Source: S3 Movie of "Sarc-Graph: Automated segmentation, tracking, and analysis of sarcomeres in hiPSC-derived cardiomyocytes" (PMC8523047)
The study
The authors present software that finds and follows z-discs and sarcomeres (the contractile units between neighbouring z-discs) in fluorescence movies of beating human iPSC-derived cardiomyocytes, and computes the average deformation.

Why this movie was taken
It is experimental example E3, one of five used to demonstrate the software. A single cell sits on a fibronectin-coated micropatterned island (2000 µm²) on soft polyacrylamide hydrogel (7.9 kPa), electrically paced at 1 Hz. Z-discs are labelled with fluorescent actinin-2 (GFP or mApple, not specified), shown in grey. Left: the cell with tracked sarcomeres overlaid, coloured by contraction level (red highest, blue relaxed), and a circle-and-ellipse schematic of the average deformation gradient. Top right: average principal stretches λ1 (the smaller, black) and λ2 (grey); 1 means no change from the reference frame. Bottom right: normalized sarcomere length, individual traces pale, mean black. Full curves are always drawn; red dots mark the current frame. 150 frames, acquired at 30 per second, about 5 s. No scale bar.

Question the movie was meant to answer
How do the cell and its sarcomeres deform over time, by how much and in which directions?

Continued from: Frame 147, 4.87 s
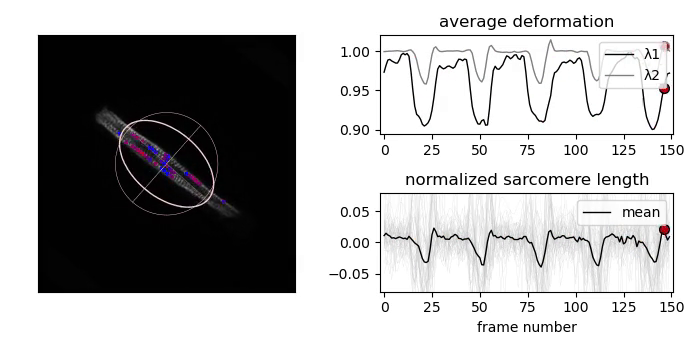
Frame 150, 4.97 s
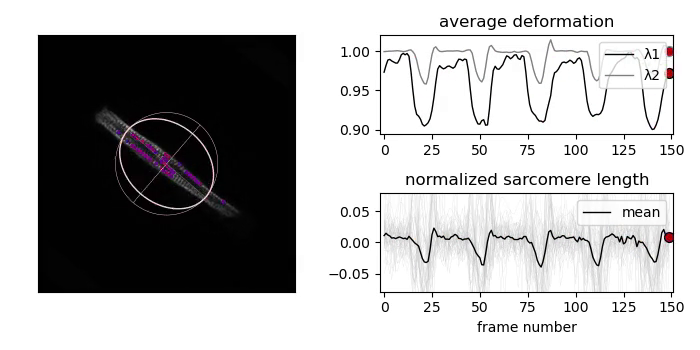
The cell finishes its fifth relaxation as its sarcomeres stop trading length. By 4.90 s most of the lengthened mid-cell cluster has shortened back, while several early-group sarcomeres are still contracted; these ease by 4.94–4.97 s. This again fits passive recoil, probably through titin, as the flanking cross-bridges detach. Mean length falls from +2% to about +1% in that first step, yet λ2 stays near 1.006 until 4.90 s and reaches 1.00 only by 4.97 s. The regional stretch therefore does not simply follow the tracked sarcomeres; untracked ones or slight residual shear may contribute. The cell's ends are back at rest by 4.90 s.

λ1 rises from 0.95 to 0.97 and is slowing, so width still lags length. The cell ends almost exactly as it began, with λ1 near 0.97, λ2 at 1.00 and mean length near +1%, strengthening the view that the movie opened late in a relaxation.

Over five beats the tracked region shortens about 3–4% along its fibres and the whole cell about 3%. The tracked region narrows about 8–10%, but the cell's labelled outline narrows only 4–5% near the middle and not detectably on the early-contracting side, so the sideways figure is local to the tracked sarcomeres.

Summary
In this micropatterned cardiomyocyte, actinin-2 marks the z-discs of myofibril bands running along the cell. In cardiomyocytes generally, paced calcium release lets myosin pull z-discs together until calcium is removed; here the cell also works against its adhesions and the gel.

The cell contracts five times, starting near 0.5, 1.5, 2.5, 3.5 and 4.5 s, in step with 1 Hz pacing. Each time, tracked sarcomeres toward one end contract first while a mid-cell cluster lengthens, so the tracked mean barely changes. The cell as a whole is nevertheless shortening: its ends draw in by about 1% at 0.50 s and 2.5% at 0.53 s into the pacing second, so untracked sarcomeres must do much of the early work. About 0.1 s later the middle contracts and the early group lengthens, probably stretched by it. Whole-cell shortening plateaus near 3% around 0.6–0.73 s, and the tracked mean reaches its minimum around 0.7 s. The early group then shortens again as the middle yields and lengthens, before the sarcomeres even out by about 0.95 s. The tracked mean overshoots to about +2% after four beats, but not the fourth, while the cell's ends are usually still slightly drawn in.

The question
The movie answers this partly. Along the fibres, the tracked region shortens reproducibly by about 3–4% (λ2 0.96–0.97), close to mean sarcomere shortening and to the roughly 3% by which the cell's ends approach. Across them λ1 reports 8–10% narrowing (0.90–0.92), but the labelled outline narrows only 4–5% near the middle and not detectably on the early-contracting side. The main compression is tilted at contraction onset (1.50 s) and closer to perpendicular as the tracked region shortens (2.60 s). The tracked region regains its length while width still lags (3.87 s), and the cell ends nearly as it began (0.00 and 4.97 s).

Timing and lengthwise deformation are clear. Sideways deformation is less certain because the tracked sarcomeres span little width. Averages hide large opposing local changes, and force and thickness are not measured.

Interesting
1. The same regions exchange length in all five beats (1.50, 2.60, 3.87 s). Mid-cell sarcomeres may activate later or build force more slowly. In similar cells, sarcomeres compete in a tug-of-war with both fixed and random parts, and motion repeats best from beat to beat on the softest gels (PMC13574337); the regularity here favours a fixed regional difference. The pattern is clear; the cause is not. Simultaneous calcium and z-disc imaging would separate late calcium from weak force, and local calcium uncaging could test each region's strength.

2. Narrowing starts together with whole-cell shortening, before the tracked region shortens, and outlasts both. A shortening cardiomyocyte is generally described as keeping its volume by expanding its filament lattice sideways (PMC9478484), so narrowing in this plane would need thickening. The flanking bands may straighten under tension and squeeze the middle, with slow return set by viscous drag or lingering cross-bridges. I am fairly confident of the timing, less of the amount. Fast volumetric imaging with a membrane label, repeated on gels of different stiffness or with a myosin inhibitor, would help.

3. Compression tilts when force is uneven, and the third relaxation briefly reverses the tilt. Bands may shear within the tracked middle, limited by z-disc links such as desmin, but the two flanks do not slide consistently at the cell's ends, so part of the tilt could come from uneven tracking. Confidence is low to moderate for shear, low for reversal. Tracking each band separately along its full length, with and without desmin, would test this.

